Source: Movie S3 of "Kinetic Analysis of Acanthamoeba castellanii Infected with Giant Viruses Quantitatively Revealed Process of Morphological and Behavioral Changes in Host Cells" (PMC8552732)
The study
The authors film the free-living amoeba Acanthamoeba castellanii (Neff strain) after adding one of four giant viruses, and use image-analysis software (PKA3) to measure the outlines, movement and number of cells.

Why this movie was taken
It is the medusavirus set. Unlabelled living cells in PYG medium lie on the bottom of a 12-well plate, seen by phase contrast with a ×20 objective; there is no stain or fluorescent marker. Four panels, each a different well filmed in parallel; the printed number is the multiplicity of infection (MOI): 0, uninfected control (top left); 1 (top right); 10 (bottom left); 100 (bottom right). Original images were taken every 40 s for 32 h, starting after 2 h of settling under the microscope; 3 s of movie is 1 h. No clock or scale bar is visible. Some image vibration comes from the microscope moving between wells.

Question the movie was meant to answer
Do the shape, movement and number of the amoebae differ over time between uninfected and medusavirus-treated wells, and does virus dose matter?

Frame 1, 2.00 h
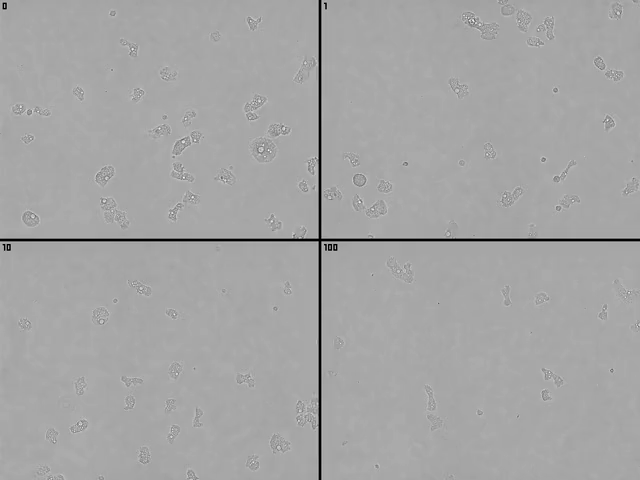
Acanthamoeba trophozoites crawl on the well floor by actin-driven extension of broad lamellipodia and spiny acanthopodia, feed by phagocytosis and macropinocytosis, and expel water through a contractile vacuole. In rich PYG medium they should keep growing and dividing; under stress, this species can round up and encyst. Medusavirus is known from other work to replicate its DNA in the host nucleus [PMC6450098], so infection could alter adhesion, motility, division or survival. Raising the MOI tests whether a larger share of cells being infected early changes the outcome.

At this point most amoebae in all four wells look like attached, active trophozoites: their outlines are irregular and lobed, some are drawn out, and their cytoplasm is full of vacuoles. No virus effect is evident yet, and single virions are too small to resolve here. A few smooth, round cells, including one in the MOI 1 well, may be loosely attached, preparing to divide or encysting; rounding also occurs in the control, so it is not specific to infection. The control also holds one very large, round, vacuolated cell, possibly multinucleate. Amoebae cover less of the field as dose rises: about 14% in the control, 11%, 9% and, at MOI 100, 5%. The MOI 100 well also starts sparsest in the paper's three other virus sets, so chance seeding is an unlikely explanation; fewer cells added, poorer settling with dense virus stock, or early loss are all possible. Later numbers should therefore be judged against each well's own start.

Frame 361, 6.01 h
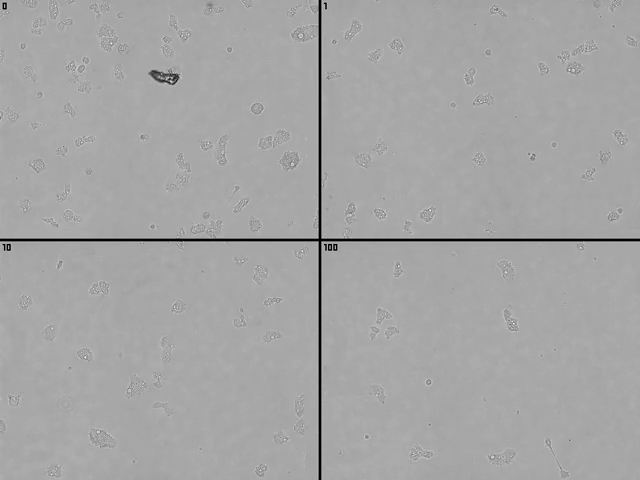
The amoebae are still crawling actively in every well, including at MOI 100: cells have so completely rearranged that few can be matched, and their outlines are still lobed and vacuole-rich. Actin-driven motility and attachment therefore survive the first hours of virus exposure. Infected cells are probably in an early phase: other work finds medusavirus DNA in the nucleus by 1 h and a clear increase only by 8 h [PMC6450098].

The control field has become more crowded, by perhaps a third to a half, which fits division in rich medium. The treated fields stay close to their starting numbers. This may be the first sign that virus slows proliferation, but cells also migrate across the field edges, so it remains tentative.

Control amoebae also begin to move a piece of debris larger than most of them. It enters at about 5.2 h with a rounded pale cell against it and reaches mid-field within about 15 minutes, while a round body elsewhere moves in another direction, so a common fluid flow is unlikely.

In the MOI 100 well, two small cell bodies have been joined by a long thread since at least 4.6 h. They may be daughters held by an unfinished division: multinucleate cells of this strain are known to divide by stretching a cytosolic bridge between them [PMC7374626]. A tail that will not detach is the alternative. A similar pair in the control, joined for at least 40 minutes, argues against a virus-specific effect. Round cells also remain in the control.

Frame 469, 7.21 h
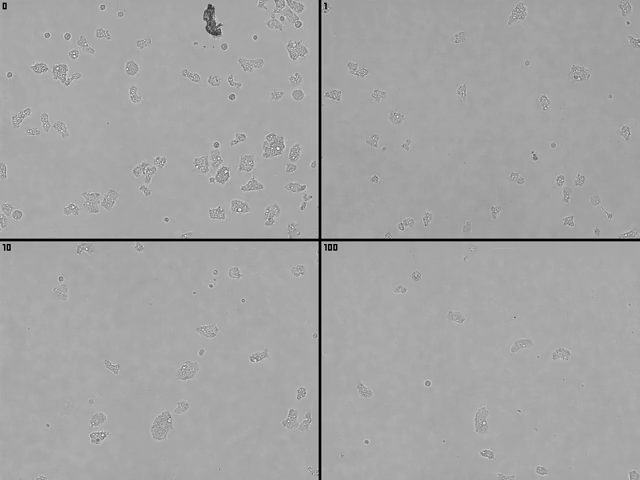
The amoebae are still crawling in every well, so adhesion and actin-driven motility survive at all three doses. Most cells have changed place and outline, and their cytoplasm remains vacuole-rich. No virus-specific change in shape is evident.

In the control, trophozoites gather around the large vacuolated cell, which stays in the same area, and then spread out again. This local crowding builds over tens of minutes, too fast for division alone, so cells must be crawling in. That weakens the earlier reading of control crowding as growth, although slower division may contribute. MOI 10 shows fewer cells than before and MOI 100 about the same or slightly more; these swings are within the exchange across the field edges.

Two small round cells in the MOI 100 well have barely moved throughout, so they are probably non-motile, encysting or dead. The control has more round cells, which argues against infection as the cause. The MOI 100 thread is gone, and a thread-tailed cell now appears at MOI 1.

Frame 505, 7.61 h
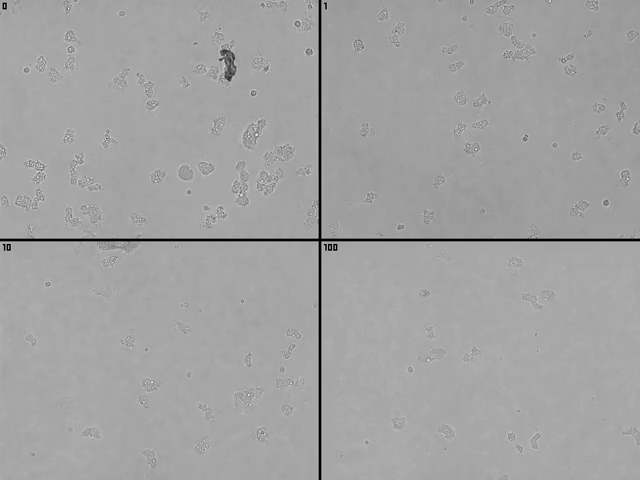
The amoebae keep crawling at every dose over these 24 minutes, so the actin machinery and adhesion remain functional. Few can be matched with their earlier positions, and irregular, vacuole-rich outlines persist even at MOI 100.

In the control, trophozoites meet in small groups around the large cell and regroup within minutes, suggesting transient contacts. That cell also crawls and is now elongated, so its earlier roundness was a passing shape. Nearby, a smooth, broad, round cell has appeared, possibly rounding before division, though no furrow is visible.

MOI 1 gains several cells, while MOI 10 and 100 stay sparse without a clear loss; migration across the edges can explain these swings. The MOI 1 thread has gone, so it was short-lived.

At MOI 100, one of the stationary round cells has shifted after amoebae came close. It was probably bumped or dragged, which would mean weak attachment; its neighbour has not moved. No dose-dependent damage is evident.

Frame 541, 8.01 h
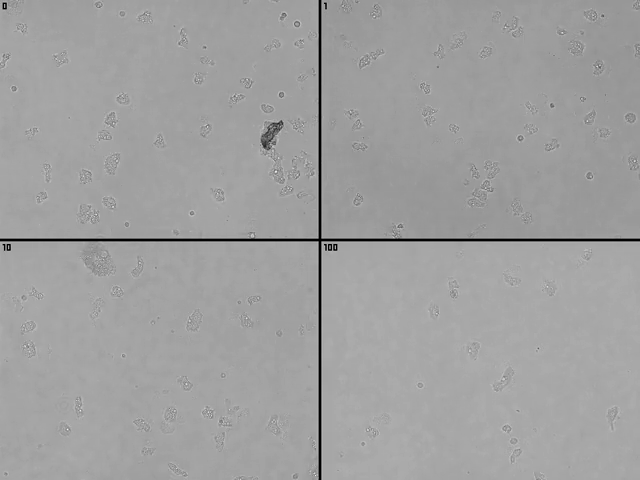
The amoebae are still generating strong traction. In the control, trophozoites press against a clump of debris and form a chain between it and the large vacuolated cell; the clump then turns and travels several cell lengths into the crowd. Crawling cells that adhere to it are probably towing it, since nearby unattached bodies do not drift with it. The large cell joins this crowd and can no longer be picked out with confidence.

The smooth, round control cell gives way within minutes to a cluster of irregular cells. It may have divided or simply resumed crawling; no furrow was seen.

At MOI 10, a giant amoeba crawls in from the field edge, with a ragged margin and a large clear vacuole, probably contractile. Giant cells are thus not unique to the control, and this one still moves in the presence of virus.

MOI 100 remains sparse but motile. The round cell displaced earlier has shifted again, supporting weak attachment, while its neighbour barely moves. The control thins as cells disperse and MOI 10 gains some, swings that crossing the field edges can explain.

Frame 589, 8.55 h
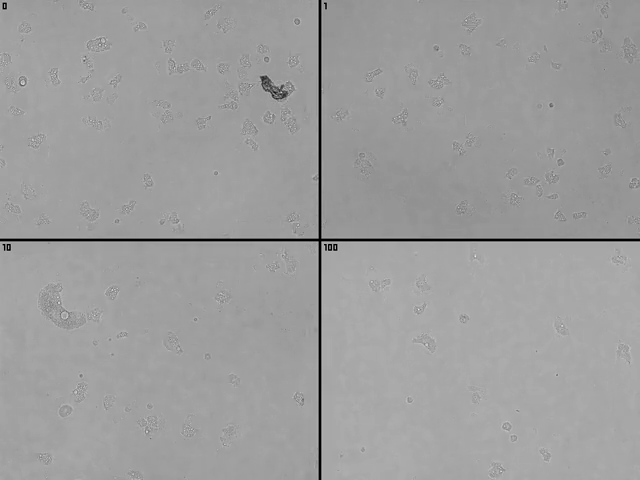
The giant amoeba in the MOI 10 well is a true crawler, able to carry a very large body forward even with virus present. It crosses most of its own length inward from the field edge as a compact oval. Late in the interval it bends into a crescent, its convex margin facing the direction of travel. Probably its two ends protrude or drag separately; splitting is possible, but no furrow or gap is visible. The large clear vacuole stays mostly toward its rear, where amoebae often carry the contractile vacuole, but no filling or emptying is seen, so that identity remains unproven.

In the control, trophozoites around the debris swing it round and shift it again, in steps, while a round cell nearby stays put. That supports towing by cells over fluid flow. A bright, smooth, round cell also appears late, so rounding continues without virus.

At MOI 100, amoebae crawl past a pair of round cells that hardly move. MOI 10 looks sparser, but no lysis is visible and edge crossing could explain it.

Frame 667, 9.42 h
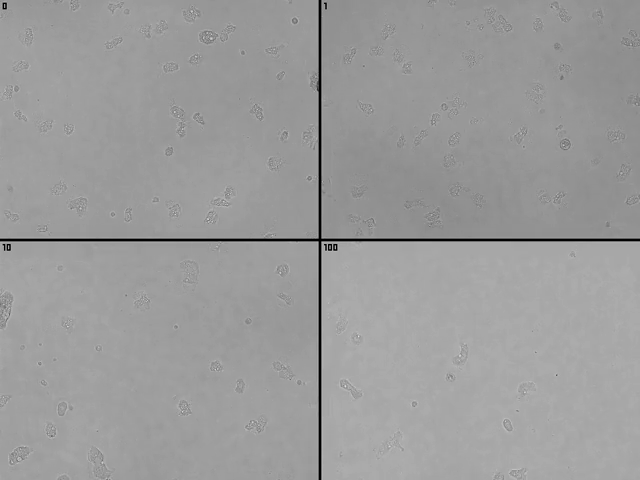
The giant MOI 10 amoeba keeps a steady polarity: it advances with the convex side of its crescent in front, draws in to a compact body with a spiny margin by about 8.8 h, and goes on in the same direction to the nearby field edge. It starts to cross that edge at about 9.2 h, and part of it still shows at 9.4 h. The crescent was therefore probably a broad leading front with its two ends spread wide, not division or a turn. The large vacuole stays on the trailing side without a clear discharge.

Control trophozoites carry the debris out of view by about 9 h, with part reappearing at the edge later, and their crowd breaks up. Control density falls while MOI 1 rises to match or exceed it, so the earlier hint of virus-slowed growth does not hold at this dose; migration probably explains both.

At MOI 1, a broad, smooth round cell stays nearly still for about half an hour, perhaps before division or in early encystment. At MOI 100, crawlers cross the static round pair, leaving a single smooth oval cell there; the partner may have been dragged off or engulfed. That field is sparser, but its cells still stretch and crawl, and no lysis is visible.

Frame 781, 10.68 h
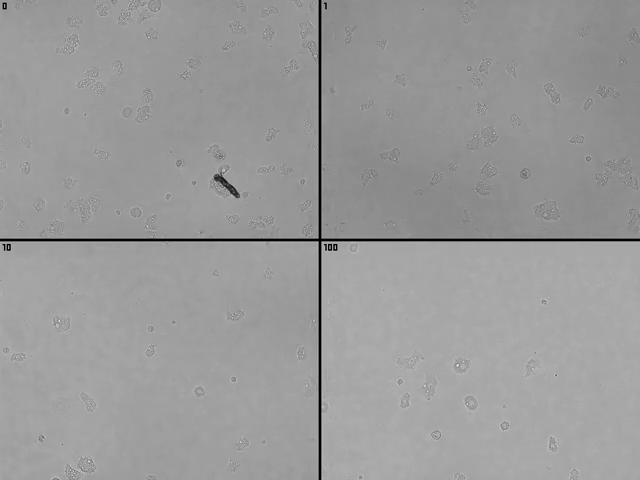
The control amoebae are still hauling cargo: the debris re-enters and travels well into the field over about an hour. A broad, pale amoeba body is repeatedly visible against its leading side, often with few other cells touching it. One large cell, clinging to the debris while pulling on the floor, could therefore do most of the towing that I earlier credited to a crowd.

The MOI 100 field has more rounded cells, though lobed crawlers persist. The smooth oval cell stays put and contracts into a smaller, rounder one, suggesting early encystment or injury; no double wall is resolved. Other smooth cells near it still creep slowly, so rounding has not abolished movement. This may be the first dose-related change, but few cells are involved, and round cells also occur in the control.

At MOI 1, what is probably the same broad round cell now shifts position without dividing, weakening the pre-division reading. The control refills while MOI 10 stays sparse on balance, but its count still fluctuates as cells cross the edges.

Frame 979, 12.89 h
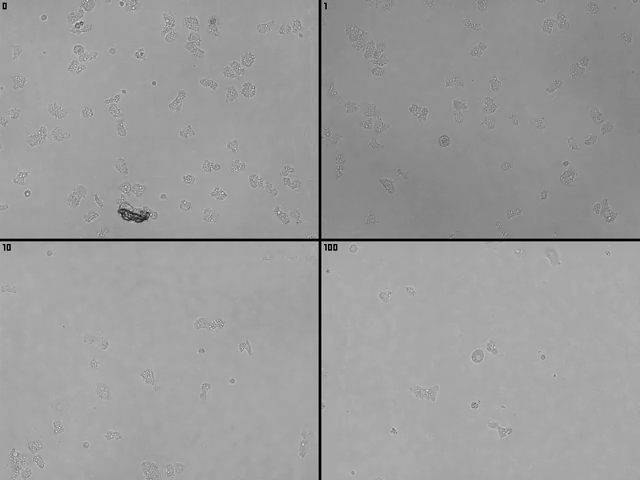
Medusavirus at the highest dose has still not stopped the amoebae crawling, but a few MOI 100 cells are settling into a rounded, inactive state. One broad smooth cell stays almost fixed for about the last 1.5 h. A neighbouring smooth oval cell holds its position, then from about 12 h shrinks to roughly half its width, leaving a small dense body with a tiny satellite. That resembles the contraction noted earlier, and could mean encystment with water loss, or death; no cyst wall or lysis is resolved. A crawler now lies over the site of the round cell that contracted earlier, so that cell may be hidden, dragged or engulfed.

The round MOI 1 cell wanders several diameters without dividing in over 2 h, arguing further against mitosis. It may be weakly attached and pushed along.

Control amoebae keep turning and hauling the debris. Control and MOI 1 stay crowded while MOI 10 and especially MOI 100 remain sparse. The dose trend is suggestive, but the MOI 100 field started sparse and edge crossing continues.

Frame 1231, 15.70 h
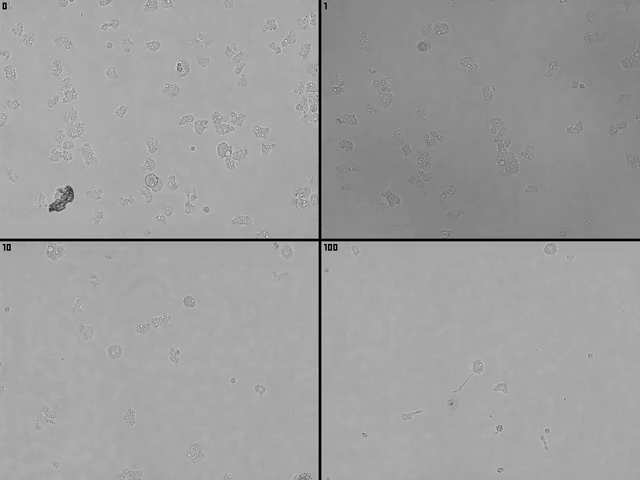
Amoebae at the highest dose are losing the ordinary crawling form, and one of them cannot finish separating. At about 13.1 h an elongated MOI 100 crawler narrows in its middle and its two halves crawl apart on a thread. Apart from about a quarter of an hour near 13.5 h, when it fades from view, the thread holds and lengthens to about seven cell widths near 15.4 h; then the far body is drawn inward. Two halves pulling from one cell fit unfinished cytokinesis better than a tail that will not detach. Multinucleate cells of this strain are known to divide by such a stretchy process, with a bridge seen to break within a half-hour recording [PMC7374626]; that virus prolongs it is a guess. The broad smooth cell leaves its fixed, rounded state at about 14.4 h as a crawler touches it, creeps a few diameters, then rounds again, smaller and with a pale ring, so its first rounding was probably not encystment.

At MOI 10, two broad cells are now round and almost stationary, one for about an hour. This extends rounding to a second dose, although MOI 1 and control also contain round cells.

Control amoebae stay crowded and lobed. The debris is hauled until about 13.8 h with a clear-rimmed round body against it, then mainly turns in place, and the body leaves it at about 15.4 h. If that is the towing cell rounding up, it supports single-cell hauling. MOI 10 and 100 remain sparse, without visible lysis.

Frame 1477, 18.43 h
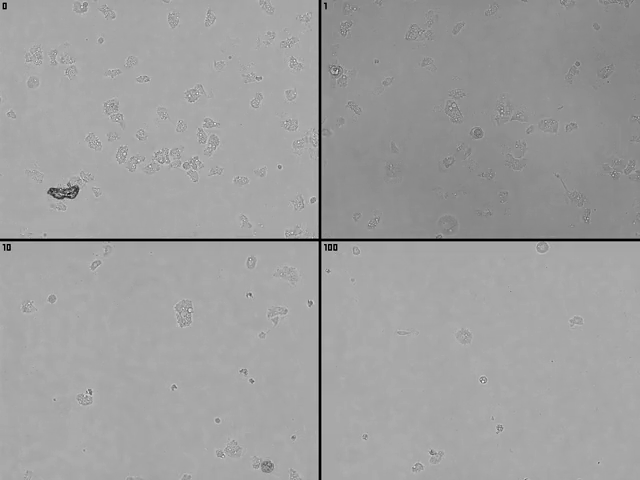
The tethered MOI 100 pair still cannot part. The bridge first seen near 13.1 h slackens, shortens and stretches again, and the two bodies separate only at about 17.9 h, nearly five hours later. The smaller body rounds up, is reeled in and is left beside its partner, which spreads into a broad, lobed, vacuole-rich cell. Cortical tension and adhesion therefore still work in part, while completion of division seems to fail; a cytoplasmic bridge formed in another way is possible. One broad round cell and two small ones elsewhere barely move.

MOI 10 now shows the same kinds of change. Several small, dense bodies have appeared among the lobed crawlers, and some hold position for an hour or more. The two rounded cells seem to join them: one condenses by about 16.2 h and is gone from its site when a crawler reaches it, and the other is smaller and smooth by about 17.4 h and is overrun near 17.8 h. They are probably dying or encysting, though neither cyst walls nor lysis is resolved. A second tethered pair appears here at about 16.4 h and repeatedly stretches and contracts.

MOI 1 stays crowded. Its round cell keeps drifting without dividing, and a thread-tailed cell shows that threads are not exclusive to high dose. Control cells remain lobed and crowded, and their round cells come and go. Since losing the clear-rimmed body, the debris only turns and shifts slightly, which supports that body having been the tower.

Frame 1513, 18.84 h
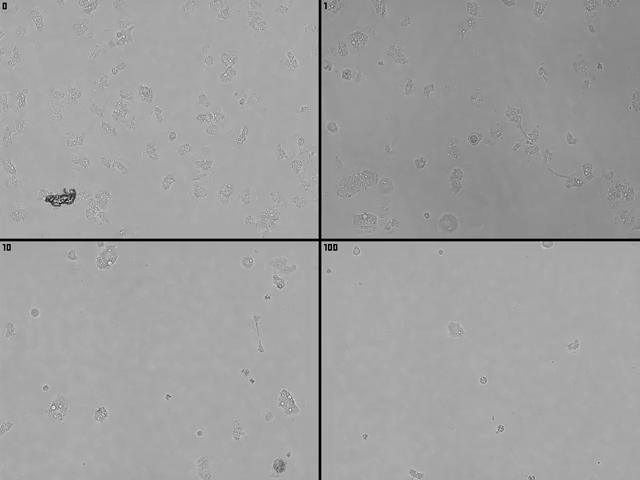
Motility now differs clearly between wells. Control and MOI 1 amoebae rearrange within about 4 minutes, so their actin-driven crawling is intact. By contrast, around this time most of the MOI 100 cell area still overlaps its own position ten minutes earlier, against about a tenth in the control. The broad lobed MOI 100 cell, the larger half of the former tethered pair, changes its margin yet shifts by less than its own diameter in 25 minutes; its small rounded partner and another small round cell stay put. That fits weakened protrusion or traction late in high-dose infection, although few cells remain and low density itself could matter. One slender MOI 100 cell still moves toward the field edge and is lost from view, so movement is not abolished.

At MOI 10 the population is mixed. Large vacuolated amoebae cross many body widths while small dense bodies barely move, perhaps because infection is uneven or out of step between cells. A thread joins two bodies, probably the pair already tethered near 16.4 h, and is stretched tight by the end.

At MOI 1, large amoebae crawl in from the edge, and late on several cells form a thread-linked chain. Threads are therefore not a high-dose feature, though lasting ones could still be favoured by infection at any dose. No lysis is visible.

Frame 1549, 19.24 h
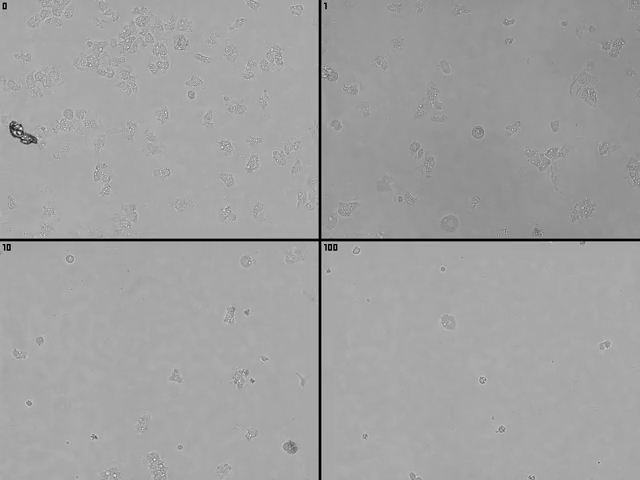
The wells now differ in how freely amoebae move, rather than in whether they can move at all. At MOI 100, the broad lobed cell draws in to a rounder outline while shifting less than its own diameter, and several small round cells stay put. This probably reflects weaker protrusion or adhesion late in infection. One cell still crawls a few body lengths, then slows as a compact two-lobed body; it could be dividing or contracting, with no separation seen.

At MOI 10, large vacuolated amoebae still cross many body widths. A small dense body that had held its place is no longer seen there after a crawler passes over the site, so it may have been engulfed or carried off. A dark rounded cell only creeps. What is probably the same tethered pair closes up, then pulls apart again on a fine thread from about 19.15 h.

Control amoebae rearrange quickly and crowd together. From about 18.9 h, with a bright body again against it, the debris travels to the field edge and partly back. At MOI 1, long threads join active crawlers, consistent with bridges or tails that release poorly. No lysis is visible.

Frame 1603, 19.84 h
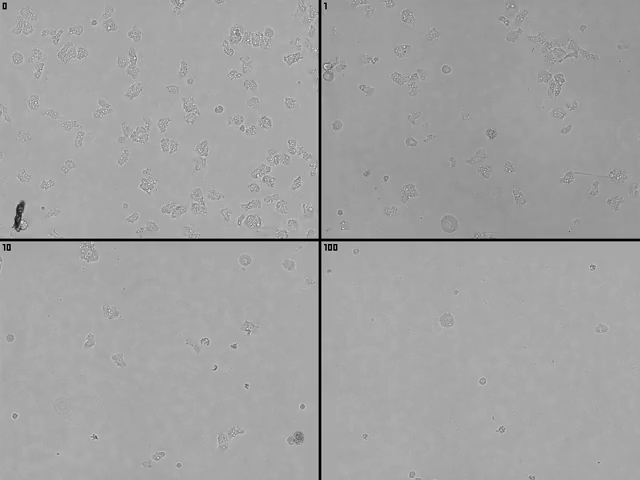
Amoebae in the control and MOI 1 wells still crawl vigorously, while those at MOI 100 barely travel. There, the broad lobed cell becomes rounder and stays in place, as do several small round cells. The two-lobed cell moves only one or two diameters and now has a single irregular outline, so division looks unlikely. Two other small bodies creep or drift farther.

At MOI 10, the small round cell near the upper field edge holds its site until about 19.6 h, then is gone within minutes as large vacuolated amoebae crawl nearby. Engulfment, dragging or detachment could explain this. Several dense bodies also shift, so they are not all firmly attached; crawlers may push them.

Control cells haul the debris out of the field, and it re-enters elsewhere with a clear-rimmed round body against it. If that is the towing cell, roundness has not stopped it pulling.

At MOI 1, the round cell that had wandered for hours without dividing abruptly condenses between about 19.4 and 19.5 h into a smaller, dark, granular body. That resembles the condensation seen at the higher doses and probably marks injury, death or encystment rather than mitosis. A straight thread also links two crawlers, while a broad pale round cell nearby stays still. No lysis is visible.

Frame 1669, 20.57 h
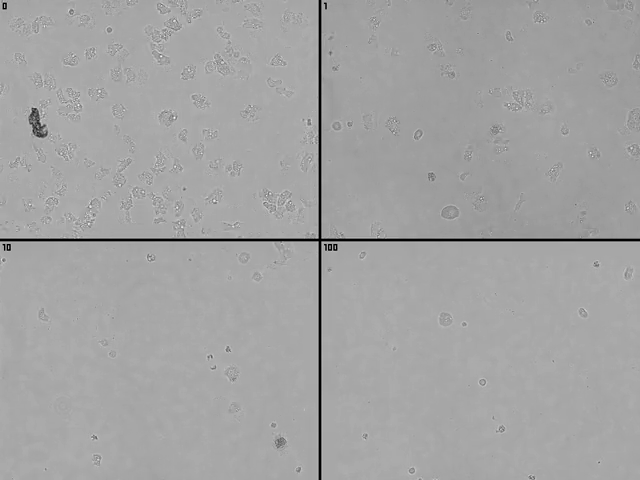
Control amoebae keep strong adhesion and traction, while infection increasingly separates the wells. In the control, lobed cells stay crowded and the debris is hauled well into the field by about 20.2 h, then swings and is drawn back toward the nearer edge by about its own length. The clear-rimmed body, visible at its end around 20.2 to 20.4 h, still fits a single towing cell.

MOI 1 is now sparser than the control. Its trophozoites still rearrange and their straight thread is gone, but a smooth oval cell holds its site throughout, and the cell that condensed earlier stays a dark, granular body while another small dense one creeps nearby. These could be early signs of what the higher doses showed. The broad pale round cell becomes oval and shifts slightly, so it is alive or being pushed; no furrow is seen.

At MOI 10, vacuolated crawlers have become fewer, probably partly by leaving the field. A large dense cell with a ragged margin creeps only about one diameter.

At MOI 100, most cells stay fixed. The former two-lobed cell is now smooth and oval and drifts about two diameters, further weakening division. No lysis is visible.

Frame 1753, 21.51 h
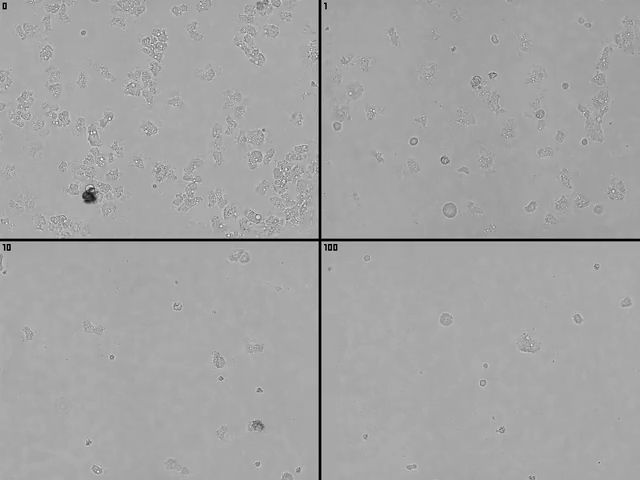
Some amoebae can still crawl in the MOI 100 well. From about 21.0 h a large, lobed, vacuole-rich cell travels in from the edge, covering a few body lengths in half an hour. It may be uninfected or at an earlier stage, so high dose has not stopped the whole population at once. The resident broad round cell stays fixed, while one small round cell drifts several diameters, so it is poorly attached or still creeping.

MOI 1 refills with lobed crawlers, so its earlier sparseness was probably exchange across the edges. Compact round cells are now more numerous among them; the smooth oval cell has rounded and hardly shifted, strengthening a possible delayed response.

At MOI 10, the dense ragged cell wanders a few diameters, farther than before, and vacuolated crawlers persist.

Control amoebae cluster densely. The debris moves several cell lengths with few neighbours touching it, and the clear-rimmed body reappears at its end, supporting one towing cell. No lysis is visible.

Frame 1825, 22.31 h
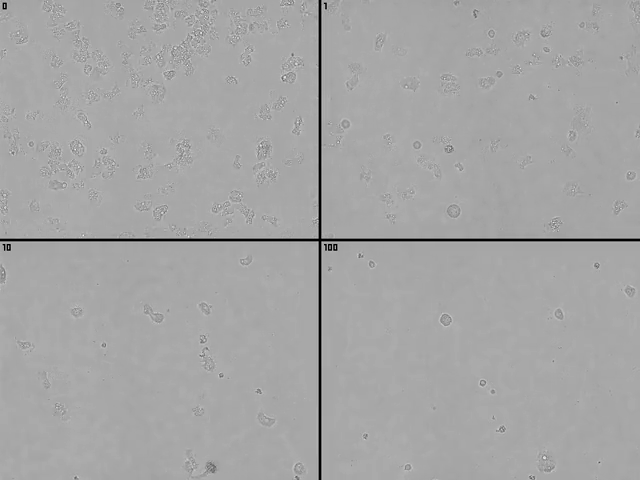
Infected amoebae at MOI 10 and 100 are slowing unevenly, cell by cell. At MOI 100 the large lobed, vacuole-rich cell crawls on about five body lengths, so its protrusion and traction work, while the broad round cell holds its site nearby. A small round cell moves past a stationary neighbour. Infection out of step between cells would explain this mix, though some crawlers may be uninfected.

At MOI 10, the dense ragged cell travels several diameters by about 21.9 h, nearly stops, then shifts again with a drawn-out tail toward a pale crawler. It may be pulled, so its travel need not be its own. An oval vacuolated cell lengthens from about 22.0 h into two lobes joined by a neck, then shortens again by 22.3 h without separating, so it is either an attempt at cytokinesis that is failing or a stretched crawler.

MOI 1 crawlers rearrange among nearly fixed round cells, which keeps a delayed response plausible. Control amoebae stay crowded and motile, and the debris leaves their field by about 21.9 h. No lysis is visible.

